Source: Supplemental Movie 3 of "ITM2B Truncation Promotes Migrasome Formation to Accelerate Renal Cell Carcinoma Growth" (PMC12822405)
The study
The authors express tagged or mutated ITM2B in cultured human renal carcinoma cells (786-O) and film them live, to test what ITM2B, a transmembrane protein that is often cleaved, does in relation to migrasomes. Migrasomes are vesicular organelles that grow on retraction fibers, the thin membrane strands left behind by migrating cells.

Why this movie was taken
It is part of the live imaging of where ITM2B goes over time. The cells express GFP-ITM2B (green, the only channel). GFP marks the N-terminal side, so it does not by itself separate full-length protein from an N-terminal fragment. It is a single panel showing retraction fibers, with part of a cell at the right at the start. For live migrasome imaging, cells were generally plated on fibronectin-coated glass and filmed by confocal microscopy. The printed clock runs from 00:00 to 03:59; its units are not stated (hours:minutes or minutes:seconds). No scale bar is visible.

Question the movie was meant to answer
What happens over time to the GFP-ITM2B signal and to the shape of the retraction fibers?

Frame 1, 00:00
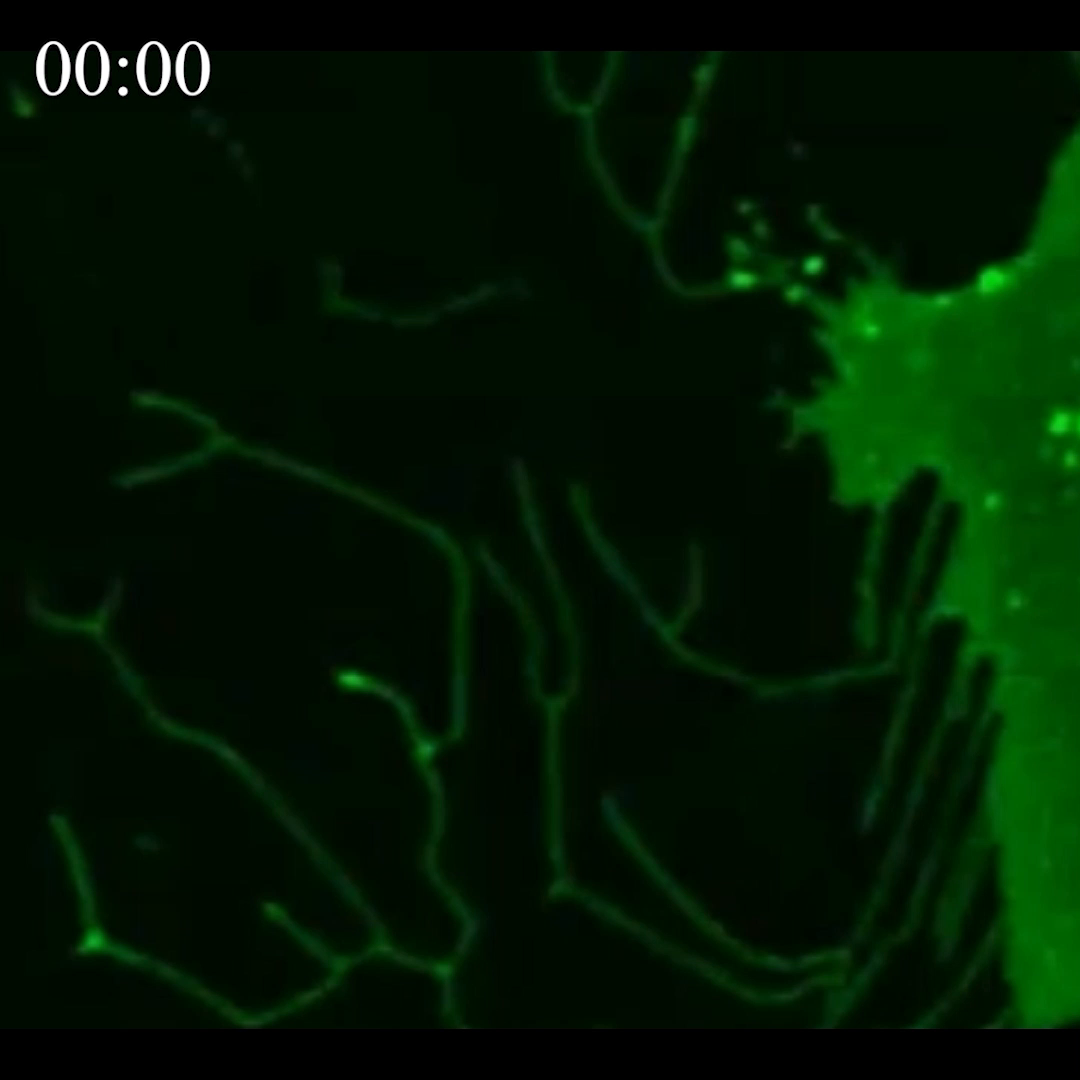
A 786-O carcinoma cell, only partly in view, is caught with its retracting side still tied to the substrate. Its margin is drawn into spikes, and thin membrane strands run from it into a branched network on ground the cell probably occupied earlier. Retraction fibers like these are known to be tubes of plasma membrane pulled out as a cell moves off while integrin adhesions hold parts of it to the fibronectin. The forks and sharp bends here are probably such anchor points, with tension keeping the stretches between them smooth.

GFP-ITM2B is spread across the cell, concentrated in bright spots that are probably endosomal or secretory vesicles, and continues along the fibers, as expected for a membrane protein carried out with the pulled membrane. ITM2B is a type II protein, so its N-terminal GFP should face the cytosol, inside the fiber.

In other cells, migrasomes swell from fibers where tetraspanins and cholesterol gather into stiff membrane domains. Here most fibers are still thin and fairly evenly labelled, with brighter spots at a few junctions and tips. The rounded bright bodies beside the upper cell edge could be early migrasomes or other membrane remnants. The test is whether ITM2B stays spread out or gathers into foci, and whether fibers swell there.

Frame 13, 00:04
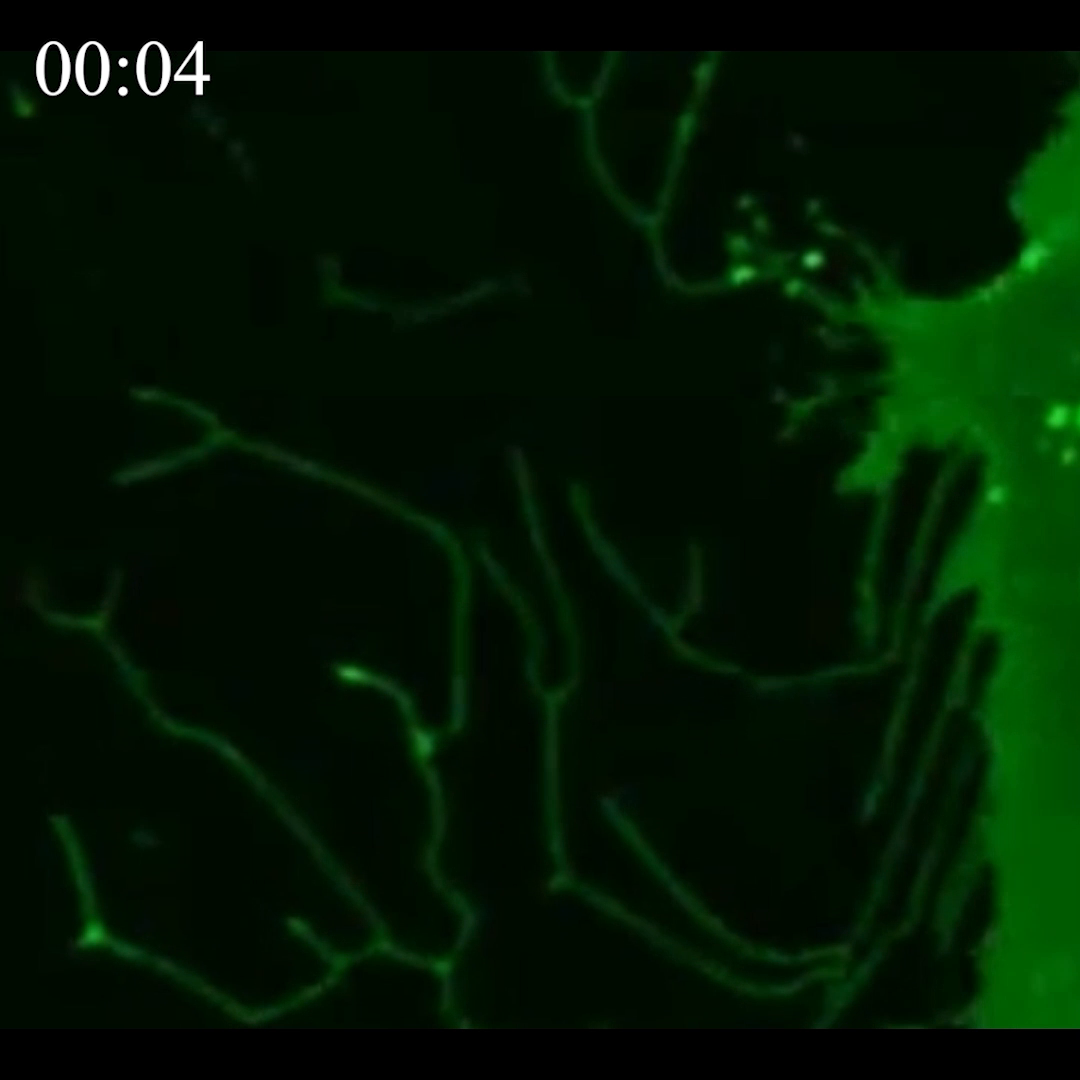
The cell is making new retraction fibers. Its spiky upper lobe pulls in, mostly near the end of this interval, while the spike tips stay where they were, so plasma membrane is drawn out between fixed tip and receding margin. A small forked strand now stands clear where the lobe had been. The tips are probably held by integrin adhesions while actomyosin contraction pulls the margin in between them, so forks may be inherited from the spacing of adhesions. The cell is not retracting everywhere: it pushes out a bulge above the lobe and spreads a little over the fibers along its lower flank, which refines my earlier "retracting side".

GFP-ITM2B enters the new strands without forming obvious foci, and the older fibers show no clear swelling. The bright bodies beside the lobe stay put as the edge withdraws, so they are probably substrate-attached. One short side branch shortens toward its junction, suggesting that its free end lost its hold and membrane tension drew it in.

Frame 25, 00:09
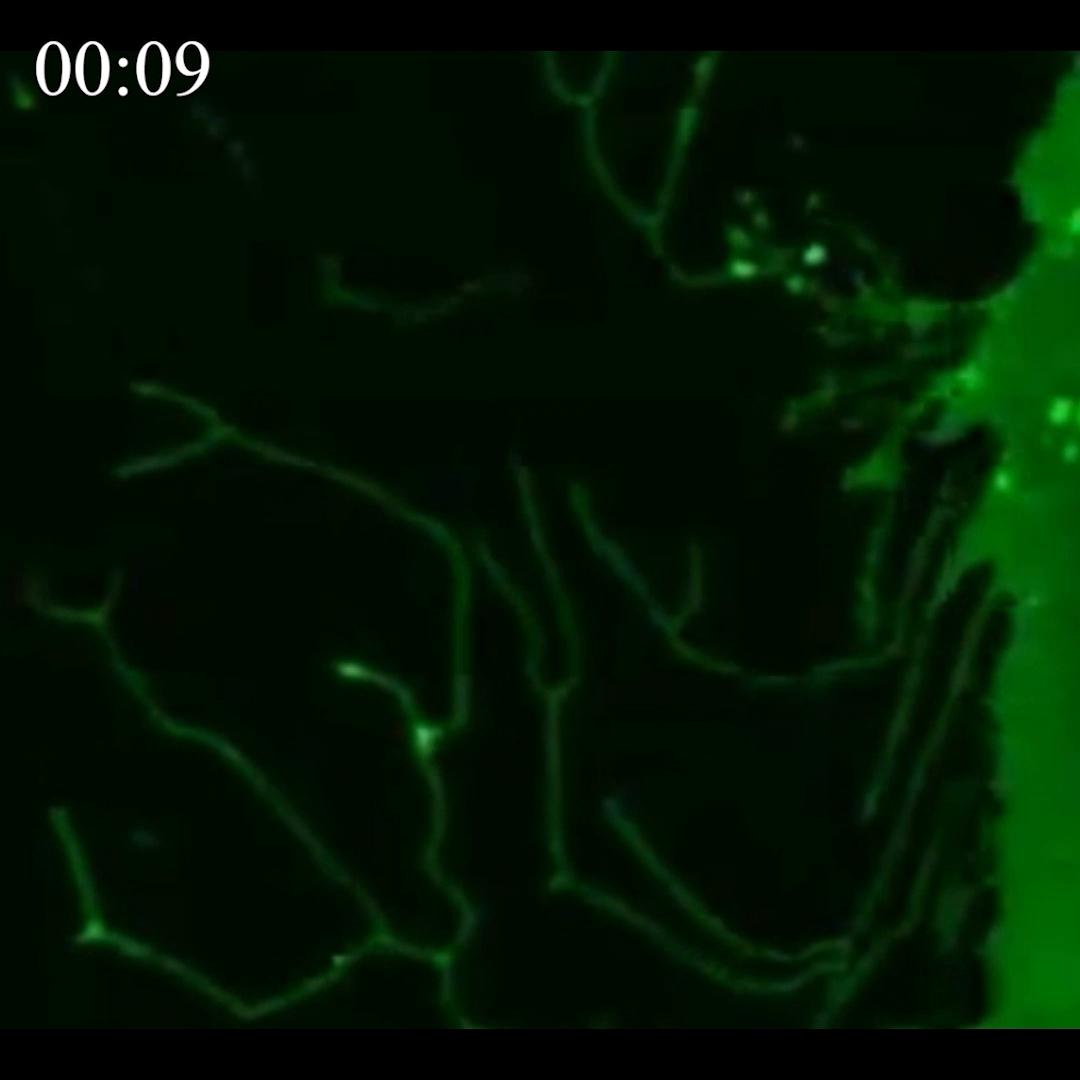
The cell gives up its upper lobe in one continuous withdrawal: the sheet drains throughout the interval, until about three quarters of the lobe area left at its start is gone. Its outer spikes hold their places, so the lobe resolves into a fan of new retraction fibers, and the triangular tip at its lower corner is left as a flat membrane patch on a narrowing tether. This supports anchored tips with contraction between them. The lower flank's wedges also pull back, lengthening the exposed fibers there.

A brighter GFP-ITM2B patch appears at the lobe's base before the main collapse and stays near the receding edge. It may be membrane folding and thickening as the lobe contracts, or clustered vesicles, rather than a migrasome.

The short side branch is now fully drawn into its junction, leaving a small bright spot, probably its absorbed membrane. One older junction, where a side branch with a bright tip meets two long fibers, becomes brighter and slightly broader. This could be the start of a swelling, though coarse compression here makes the size uncertain. The other older fibers remain thin, so ITM2B shows no general gathering into foci.

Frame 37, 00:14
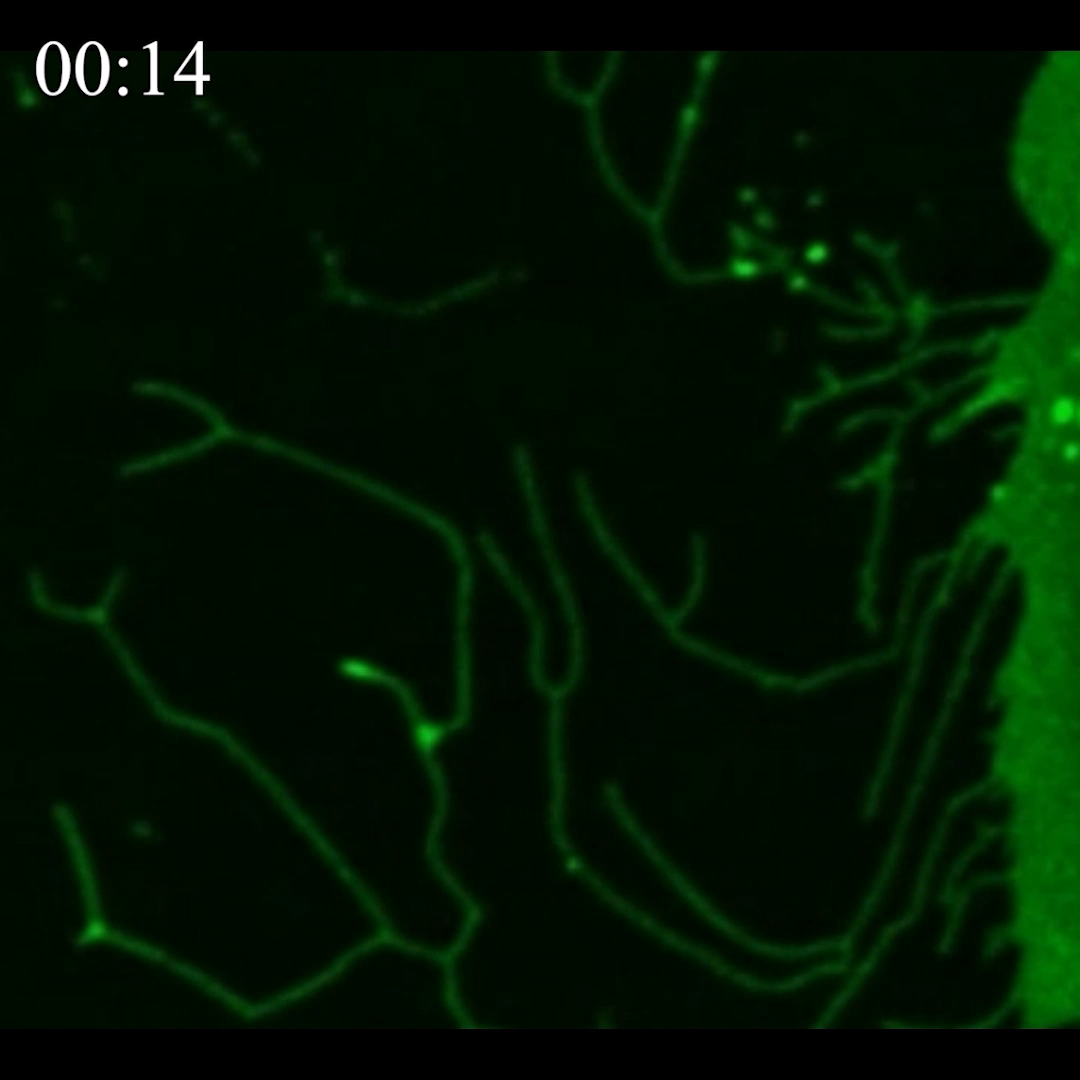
The cell has now turned its former upper lobe into a branching array of retraction fibers. The sheet between anchored spikes has emptied back into the body, leaving tubes that fork and converge on the margin. The flat triangular tip has thinned into a small fork, its membrane probably drawn along the tether. The lower flank also withdraws, exposing short new branched strands, while the bulge above stays smooth and rounded, so retraction remains local.

The bright GFP-ITM2B patch at the lobe's base is gone, with a tapering fiber root near its place, which favors folded membrane or passing vesicles over a migrasome. Along an older fiber, one sharp corner relaxes into a gentler bend, suggesting that an anchor slipped under tension.

GFP-ITM2B fills the new fibers fairly evenly, and the rounded bodies beyond them stay put without clear growth. In the older network, the bright junction with the side branch is a little wider and brighter again. The image sharpens abruptly at 00:14, so the size step itself is uncertain, but the direction fits a swelling that began before this interval.

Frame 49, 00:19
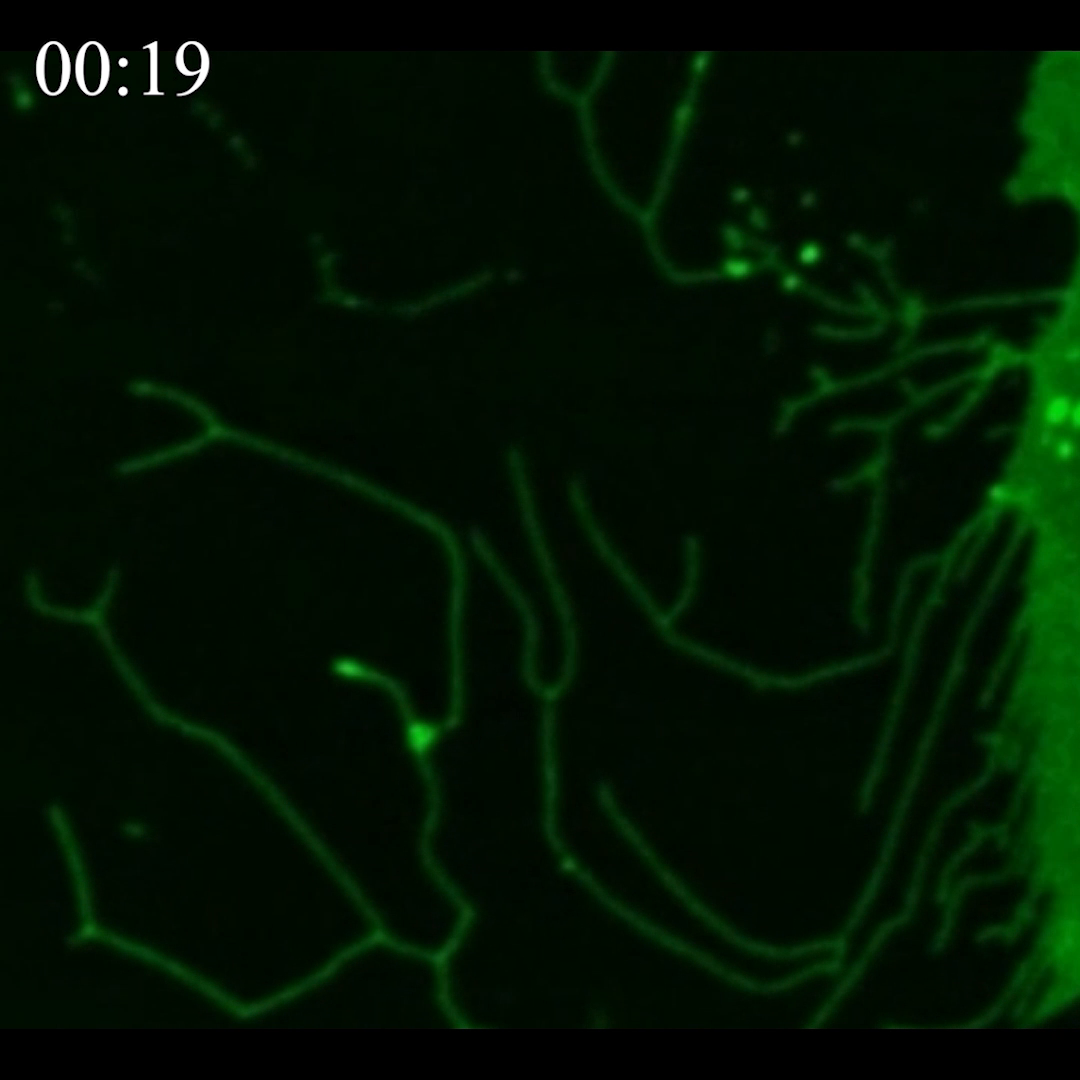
The cell keeps withdrawing, and the way its margin narrows shows how branched fibers arise. At the former upper lobe, a thick finger thins into a strand. The wedge of cytoplasm joining its root to the neighboring roots drains into the body, so several fibers now meet at one small node on a short stalk. Forks can therefore form where fiber roots converge as the sheet between them empties, as well as from adhesion spacing.

The bulge above is no longer smooth: its edge pulls back around a pointed corner, and a deep concave arc opens between it and the uppermost fiber, which lengthens. Such arcs are typical of contractile edges slung between adhesions, so this corner is probably a new anchor. The lower flank also recedes, baring longer fibers.

In the older network, two bright knots of GFP-ITM2B part ways. The junction with the side branch keeps widening and gains about a third in signal, so it is swelling. The knot at the lower-left bend, until now the brightest, loses about a third of its signal and thins toward fiber width, its membrane probably spreading into the fibers it joins. A bright knot is therefore not yet committed to becoming a migrasome. Elsewhere GFP-ITM2B stays fairly even along the fibers.

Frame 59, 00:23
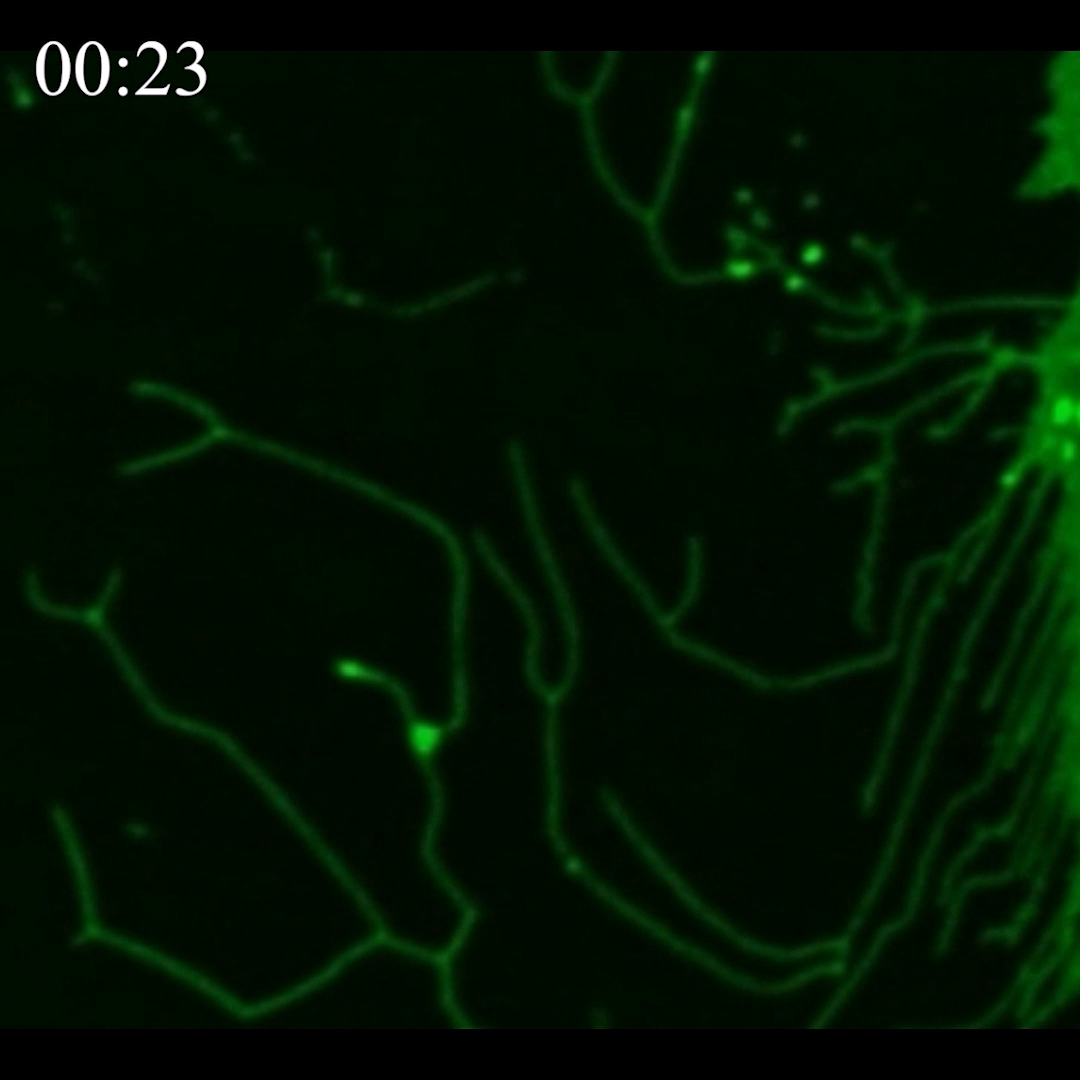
The cell now pulls back along its whole lower flank, and this retreat proceeds steadily through the interval. The broad margin gives way to a dense set of nearly parallel retraction fibers slanting toward the part of the body below the fan. Their shared direction probably records the line of pull, with closely spaced adhesions holding many strands while the thin sheet between them empties. Some streaks nearest the body may still be folds in that sheet rather than separate tubes.

The corner of the upper bulge stays almost in place while the edge around it recedes and leaves it sharper, which supports its being an anchor.

A bright GFP-ITM2B spot at the lower fiber root moves back with the margin instead of being left on a fiber, so it is probably a vesicle or thickened membrane at the root. The new fibers carry fairly even signal. The bright junction in the older network goes on swelling, about a tenth wider and roughly a fifth richer in GFP-ITM2B over the interval, while its fibers stay thin. Fiber extraction at the cell edge and swelling further out thus run at the same time, as in early migrasome growth on fibers already pulled.

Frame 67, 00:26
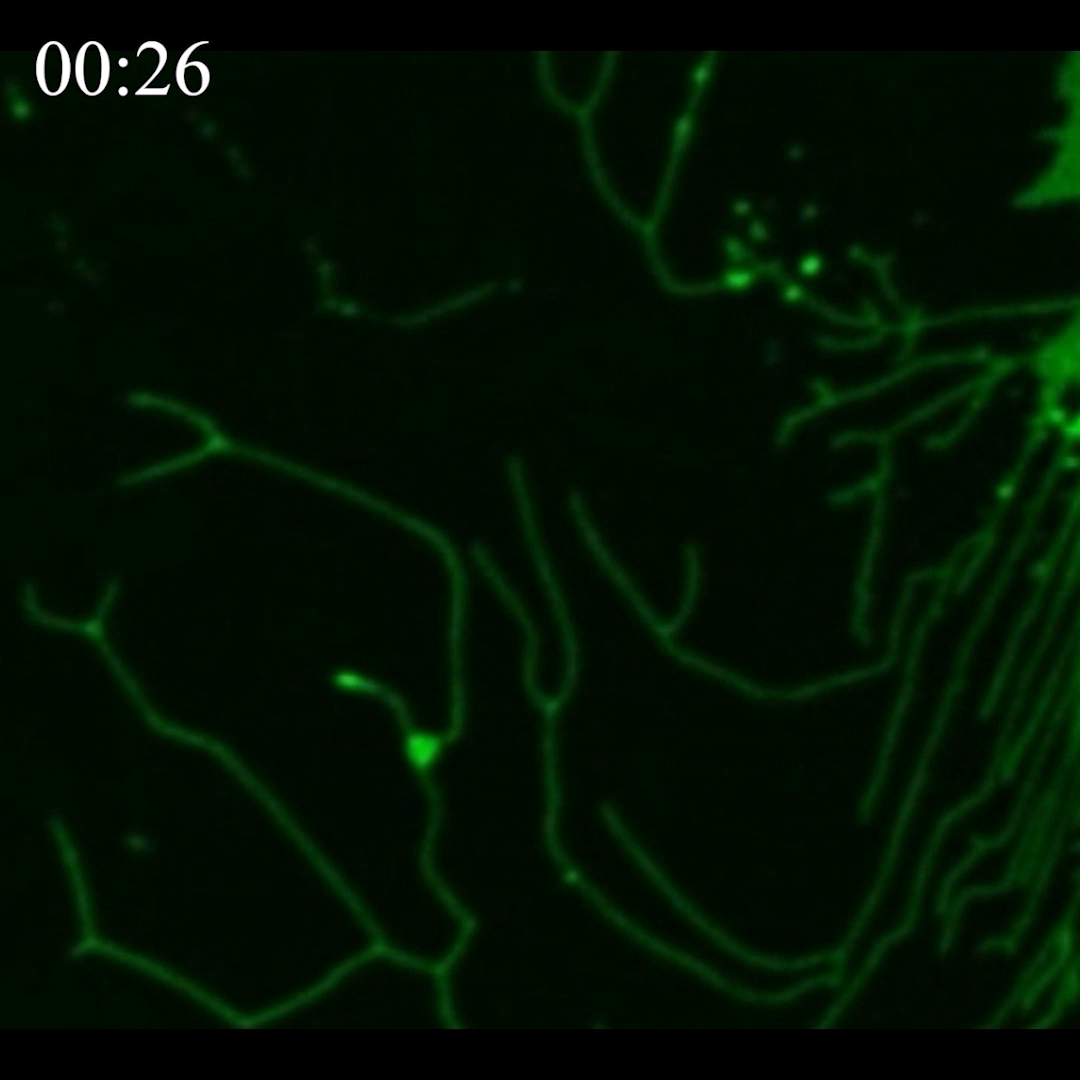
The cell's lower flank empties further, and what were streaks in a thin sheet are now separate, nearly parallel retraction fibers with bare substrate between them. This settles my doubt that some were folds: most are discrete strands. Their outer ends hold position while their roots move off with the body, as anchored tubes lengthened from the cell side would. The fan's shared stalk also thins as its cytoplasm drains. A short stub between the fan and lower fibers disappears, probably absorbed after losing its hold.

The bright GFP-ITM2B spot I described as moving back with the margin now stays put relative to neighboring fibers while the cell leaves it behind, so it is stranded on a fiber. It could be a trapped vesicle, a membrane thickening or a migrasome precursor; it has not visibly grown. Larger spots gather where the fibers join the body, and most remain with the cell.

In the older network, the bright junction keeps swelling and gains about another fifth in signal. The fork upstream of it, along the upper fiber, also brightens into a small knot while both of its arms keep their length, so GFP-ITM2B can gather at a junction before any branch is drawn in.

